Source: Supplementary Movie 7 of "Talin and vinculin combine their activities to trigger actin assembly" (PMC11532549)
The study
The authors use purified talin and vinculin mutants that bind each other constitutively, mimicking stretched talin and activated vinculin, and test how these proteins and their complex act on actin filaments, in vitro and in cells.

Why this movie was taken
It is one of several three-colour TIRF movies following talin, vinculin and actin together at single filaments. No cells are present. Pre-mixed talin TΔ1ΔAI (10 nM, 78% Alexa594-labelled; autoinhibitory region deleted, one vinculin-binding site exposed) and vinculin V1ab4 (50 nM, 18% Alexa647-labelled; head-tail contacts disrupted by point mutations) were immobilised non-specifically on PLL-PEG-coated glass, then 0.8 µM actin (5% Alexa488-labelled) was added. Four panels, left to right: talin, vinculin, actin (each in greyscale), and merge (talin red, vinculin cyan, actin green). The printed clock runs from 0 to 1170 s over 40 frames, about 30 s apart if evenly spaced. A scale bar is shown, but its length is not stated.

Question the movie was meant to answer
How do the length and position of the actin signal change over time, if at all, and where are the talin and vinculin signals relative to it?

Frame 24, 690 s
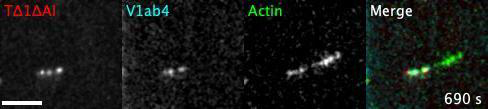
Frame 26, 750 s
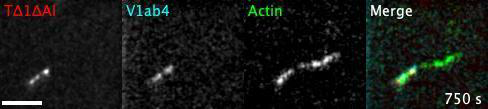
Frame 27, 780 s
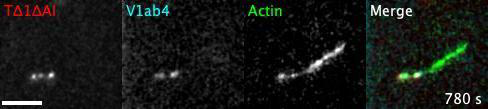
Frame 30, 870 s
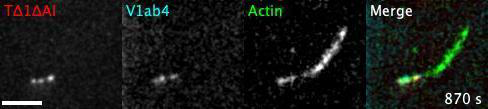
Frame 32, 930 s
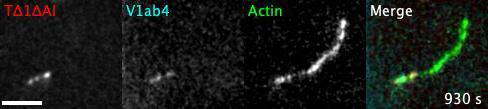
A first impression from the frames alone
The junction bends like a local hinge, so the new actin may be a second filament held by the complex. Frames: the old and new stretches rotate semi-independently. At 660 s the old part is tilted and the new part flat, at 690 s the reverse, and a similar exchange occurs between 750 and 780 s. The bend therefore changes sense over a short dim junction, although the line is straight at 840 s. Established: actin filaments are stiff on micrometre scales. Inference: this could be a soft joint, meaning a new filament nucleated at, or held by its pointed end at, the complex, rather than the old barbed end being uncapped. Growth from near-zero length fits either model. A projected arch off the surface could also look like a hinge.

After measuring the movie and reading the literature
Bending at actin junction: no hinge shown
In the one filament filmed, the line does bend both ways where new actin leaves the talin-vinculin-coated stretch, but not measurably more than bare actin further along it, so the bending does not show a loose joint; a constant dim gap just past the complex is real and unexplained.

The test that would decide this, whether one filament runs unbroken through the complex, cannot be run on these frames. One measurement also went against my reading: a bare filament in Supplementary Movie 4 bends much less near its complex (SD 7 degrees, 22 frames) than this joint does (p=0.0005).

The movie shows a short actin stretch coated with talin and vinculin that, after about ten minutes, grows a long uncoated extension. The first reader saw the two parts swing against each other and proposed a soft joint, meaning a second filament.

The swing is real in this one filament: -35 degrees at 660 s, near zero at 690-720 s, -30 at 750 s, +27 at 780 s, +11 at 840 s. The 690 s reversal was overstated. What is not shown is that the joint is special. Bare actin on the same filament gave SD 13-22 and bends up to 58 degrees, against 19 at the joint over 19 frames, or 14 in the 14 frames with a bare control. The captured filament of Movie 6 behaved similarly (SD 20.5, 22 frames). The two control movies thus disagree, and the same-filament control is the closest match. Against me too, bare windows 24-48 px out never bent below -10 degrees (0 of 48), while the joint did in 5 of 19; such bends occur further out. The early large bends have no same-time control, and a 7 px scan puts the junction among the more variable places.

The test has limits. An added hinge of 30 degrees SD would be detected in 86% of trials, 25 in 69%, 20 in only 41%. A loosely swinging joint is unlikely; a mildly soft one is not excluded.

Published stiffness of bare actin predicts bends this large if the scale bar is about 5 micrometres (inference). Four bright marks on the new actin keep fixed distances from the talin spot while the tip advances, so growth is at the far tip, in line with the authors' labelling in Fig. 4D.

A dim zone just past the complex remains: present in 19 of 19 frames, 0.16-0.35 of the brightness further out, and absent in Movies 4 and 6. Bleaching does not explain it, and it does not follow bend angle. Lift-off or a real break are both untested.

The source paper reports the event as transient capping and release and, in what I read, does not discuss the bend or gap. I rate continuous bending at 70% and a second filament at 12%.

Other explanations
1. Second filament nucleated or held by its pointed end at the complex (the reader's proposal). For: dim gap here in 19 of 19 frames but in neither control movie; sign changes; Movie 4 filament stiffer than this joint; growth from near zero length. Against: no excess variance within the same filament; marks keep a fixed distance, with no sliding or separation. A stiff join, or one with extra softness under about 20-25 deg SD, is not excluded. About 12%.
2. Lift-off: the filament arches beside the bulky complex, lowering TIRF signal and distorting projected angle. For: fixed dim zone. Against: dimness does not track bend (r=0.12, p=0.63); two other complexes show no such zone. No height data; compatible with continuity. A plausible but untested cause of the gap.
3. Stiff coated bundle with bending concentrated at its edge. For: talin and vinculin along the old part, constant talin span 22-25 px; vinculin bundles actin. Against: no SD peak at the edge in 10-18 px windows; old actin not brighter than new, though bleaching may hide that. Under 10%.
4. Display or tracing artefact. Bends are visible in raw frames, so not their source. Clipping at 255 and a low black level exaggerate gap contrast.

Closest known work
PMC11532549 (source, opened in passages): nearest; same event read as uncapping, no angle measurement. PMC11786770 (opened in passages): bare vertebrate actin persistence length about 8.5-11 um; explains bends of this size; no talin or vinculin. PMC7682986 (opened in passages): talin-activated vinculin makes flexible mixed-polarity bundles; not an end joint. PMC3762362 (opened in passages): daughter filaments nucleated on mother filaments by Arp2/3, a true second filament but a side branch. Six searches returned no talin-vinculin hinge. What is left as new: only an unexplained dim gap in one filament.

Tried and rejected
Insertional growth at the complex: marks do not move away from it. Bleaching as the cause of the gap: dim from frame 22 and stable. Gap as a general property of complexes: absent in Movies 4 and 6. Gap dimness linked to bend: none. My earlier use of anticorrelated orientations as evidence against a hinge: withdrawn, a pivot between held ends predicts it too. My earlier statement that a free hinge is excluded: narrowed to the power figures in a check. Automatic trace failed at frame 23, replaced by a column-wise ridge trace. Absolute lengths not relied on: bar length unstated and the Fig. 4D calibration ambiguous.

